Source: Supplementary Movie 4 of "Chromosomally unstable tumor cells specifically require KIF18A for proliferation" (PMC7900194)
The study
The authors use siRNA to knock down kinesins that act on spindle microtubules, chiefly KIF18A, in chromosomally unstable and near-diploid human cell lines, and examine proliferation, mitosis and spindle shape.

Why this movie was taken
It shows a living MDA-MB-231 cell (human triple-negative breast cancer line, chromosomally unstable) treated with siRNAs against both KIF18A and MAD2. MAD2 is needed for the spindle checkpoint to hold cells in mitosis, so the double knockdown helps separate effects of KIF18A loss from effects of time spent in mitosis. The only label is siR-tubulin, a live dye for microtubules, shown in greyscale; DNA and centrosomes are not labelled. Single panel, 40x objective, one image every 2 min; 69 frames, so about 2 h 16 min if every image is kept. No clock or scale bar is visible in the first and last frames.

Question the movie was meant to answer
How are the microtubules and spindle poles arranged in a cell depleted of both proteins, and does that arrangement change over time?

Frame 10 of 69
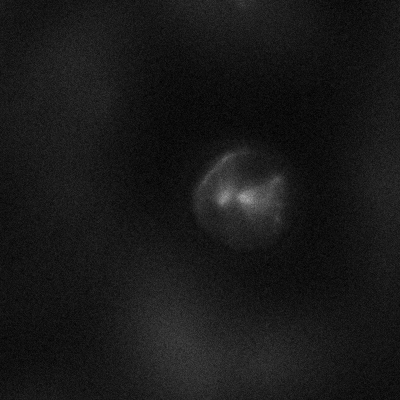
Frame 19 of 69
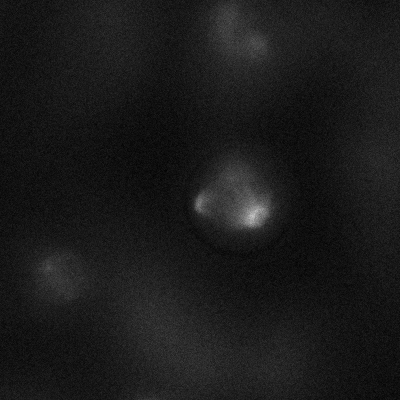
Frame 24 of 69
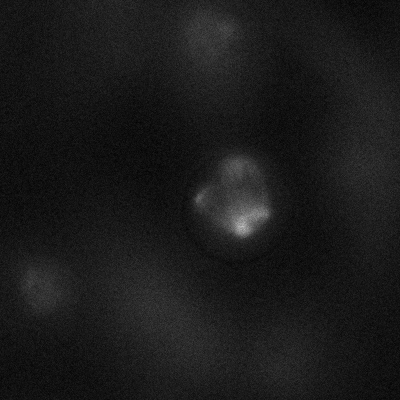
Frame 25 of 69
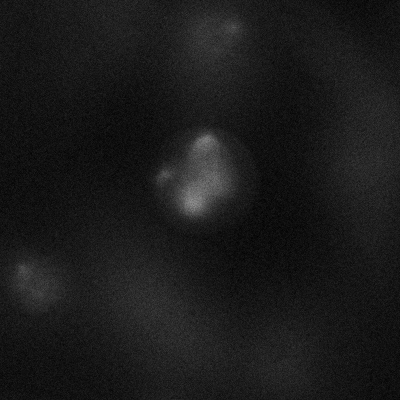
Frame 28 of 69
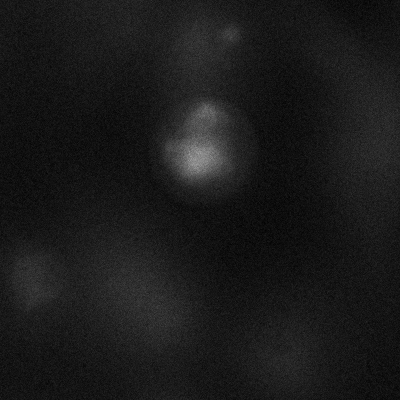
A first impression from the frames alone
One spindle pole seems to stretch into a continuous bar before it divides, within minutes of bipolarity. Frames show two focused poles at 12. One pole is broad by 14, forms an elongated bar roughly across the spindle axis at 16, and by 18 is a tight focus plus a diffuse mass. The bar is what distributed strain on cohesive pole material should look like, rather than two ready-made asters parting. It comes about 12-16 min after probable envelope breakdown, so a long arrest cannot have caused it. Inference: altered kinetochore-microtubule forces without KIF18A could pull the pericentriolar material apart. A tilted ring of fibres or unclustering of extra centrosomes could also give a bar.

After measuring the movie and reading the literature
A microtubule bar precedes one spindle pole's split
In one cancer cell lacking KIF18A and MAD2, a spindle pole broadens and, for a single 2-minute frame, forms an unbroken band of microtubules before the next frame shows two separate poles, but the band could be fibres joining parted poles or a tilted pole rather than stretched pole material.

What this movie cannot show comes first: only tubulin is labelled, in one cell and one focal plane, so whether pole material stretches, and whether KIF18A loss or kinetochore fibres cause it, is untested. No MAD2-only movie is among the files.

A cell needs each end of its spindle to stay in one piece. In this cell (1 of 1), depleted of KIF18A and MAD2, one end does not. Two asters meet at frames 8-10 and form a bipolar spindle at 11-12. The left pole broadens, from 12x6 px at frame 12 to 15x10 px at frame 14, and at frame 16 is a band 25x9 px lying 72 degrees from the spindle axis. At frame 17 there is a compact focus, a diffuse mass about 45 px away, and a gap between. Saturation and repeated frames do not explain it; the cell moves by up to 9 px, which cannot lengthen a pole within a frame. But the unbroken bar is one frame, and its upper end is out of focus: the outer edge widens from 7 to 14 px.

What is the bar? A flat box fits best (rms 2.0), which favours a true bar and goes against my reading; so does the absence of two foci at frames 12-15. Two compact foci with an empty gap fail (11.1), but a compact focus with a broad blurred mass does nearly as well (3.0). The bar is already about as long as the separation 2 min later. Of three other KIF18A-knockdown tubulin movies, one gives a clear bar: Movie 6, with UMK57. There a second focus is visible first, and then a bar with a spot at each end, thinning to a fibre that joins the poles. Figure 4g also shows a band between parted poles. Control poles are broad and arc-shaped early, up to 20x16 px, without splitting, so breadth alone does not predict rupture.

I favour ordinary splitting with fibres bridging parting foci (50%); stretched pole material 20%, tilt as sole cause 20%, extra centrosomes 10%.

The timing argument is published: the paper reports splitting shortly after envelope breakdown, cites this movie, plots 0-40 min, and shows about 2% splitting with MAD2 loss against 11% with both. Its evidence for fragmentation is fixed-cell gamma-tubulin and centrin. Pole fragmentation is known after Aurora-A and CENP-W loss, and stretch-then-fragment in oocyte organising centres. What is left as new is a one-frame shape in one cell. Pericentrin and centrin in depth, in double-knockdown and MAD2-only cells, would settle it.

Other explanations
(1) Cohesive pole material stretched into a bar before it breaks (first reader): 20%. For: widening f13-16, bar across the old pole position, no valley at f16; fixed cells show centriole-free gamma-tubulin fragments (Fig. 4e). Against: tubulin is not pole material; 2 min sampling; Movie 6 shows foci first, bar after. (2) Tilt or defocus of a broad ring-shaped pole as sole cause of the bar: 20%. For: blur at f14-15 and the focus gradient along the bar; control poles are broad arcs with long axes of about 9-20 px and never split. Against: no control pole measured reaches 24.8 px, and a third pole follows here at f17 and persists to f24. Tilt probably contributes in any case. (3) Unclustering of extra centrosomes: 10%. For: MDA-MB-231 has extra centrosomes about 35% of the time (PMC12121739). Against: only two asters at f7-10; four centrioles in about 75% of spindles in the source paper. Centriole disengagement cannot be told from the best explanation or rival 1 with tubulin alone.

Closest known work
Nearest: PMC7900194 (source; opened, passages): same event, early pole splitting in these cells, attributed to PCM fragmentation; a bar intermediate is not described in passages read, and that one-frame shape is all that is left as new. PMC4198083 (opened, passages): CENP-W loss, HeLa imaged every 3 min, bipolar spindles then pole fragmentation within 2 h of NEBD, fragments lacking centrioles; no bar described in passages read. PMC3226445 (opened, passages): Aurora-A loss fragments poles through unbalanced microtubule forces, relieved by Nuf2 or Eg5 inhibition; same force idea, other perturbation. PMC12121739 (opened, passages): Myo10/HSET knockdown; force-dependent PCM fragmentation near metaphase in HeLa. PMC4501430 (opened, passages): oocyte MTOCs stretched by dynein into ribbons before fragmenting, so stretch-then-break is known, but acentriolar and on the nuclear envelope. PMC6073210, PMC10936824 (not opened; abstracts only): centriole splitting with pole loss; pole fracture under compression.

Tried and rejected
Two compact foci with an empty gap at f16: rejected (rms 11.1 against 2.0 for a box). One compact focus plus a broad blob: not rejected (rms 3.0). Saturation or repeated frames as cause: rejected. Drift as sole cause: unlikely; up to 9 px over f12-18, and a shift between frames does not lengthen a pole within one frame. Hessian ridge direction to tell fibres along the bar from fibres fanning off it: inconclusive; most f16 angles, 49-66 deg, follow the bar, as either kind would when blurred. Elongation as a marker of coming splits: rejected, since control poles reach 20.1x15.8 px, though not 24.8 px. Movie 6 bar reaches 21.6x6.8 px at f74. Pixel sizes are not stated, so lengths are compared in pixels. The 70% region can merge with neighbouring fibres.

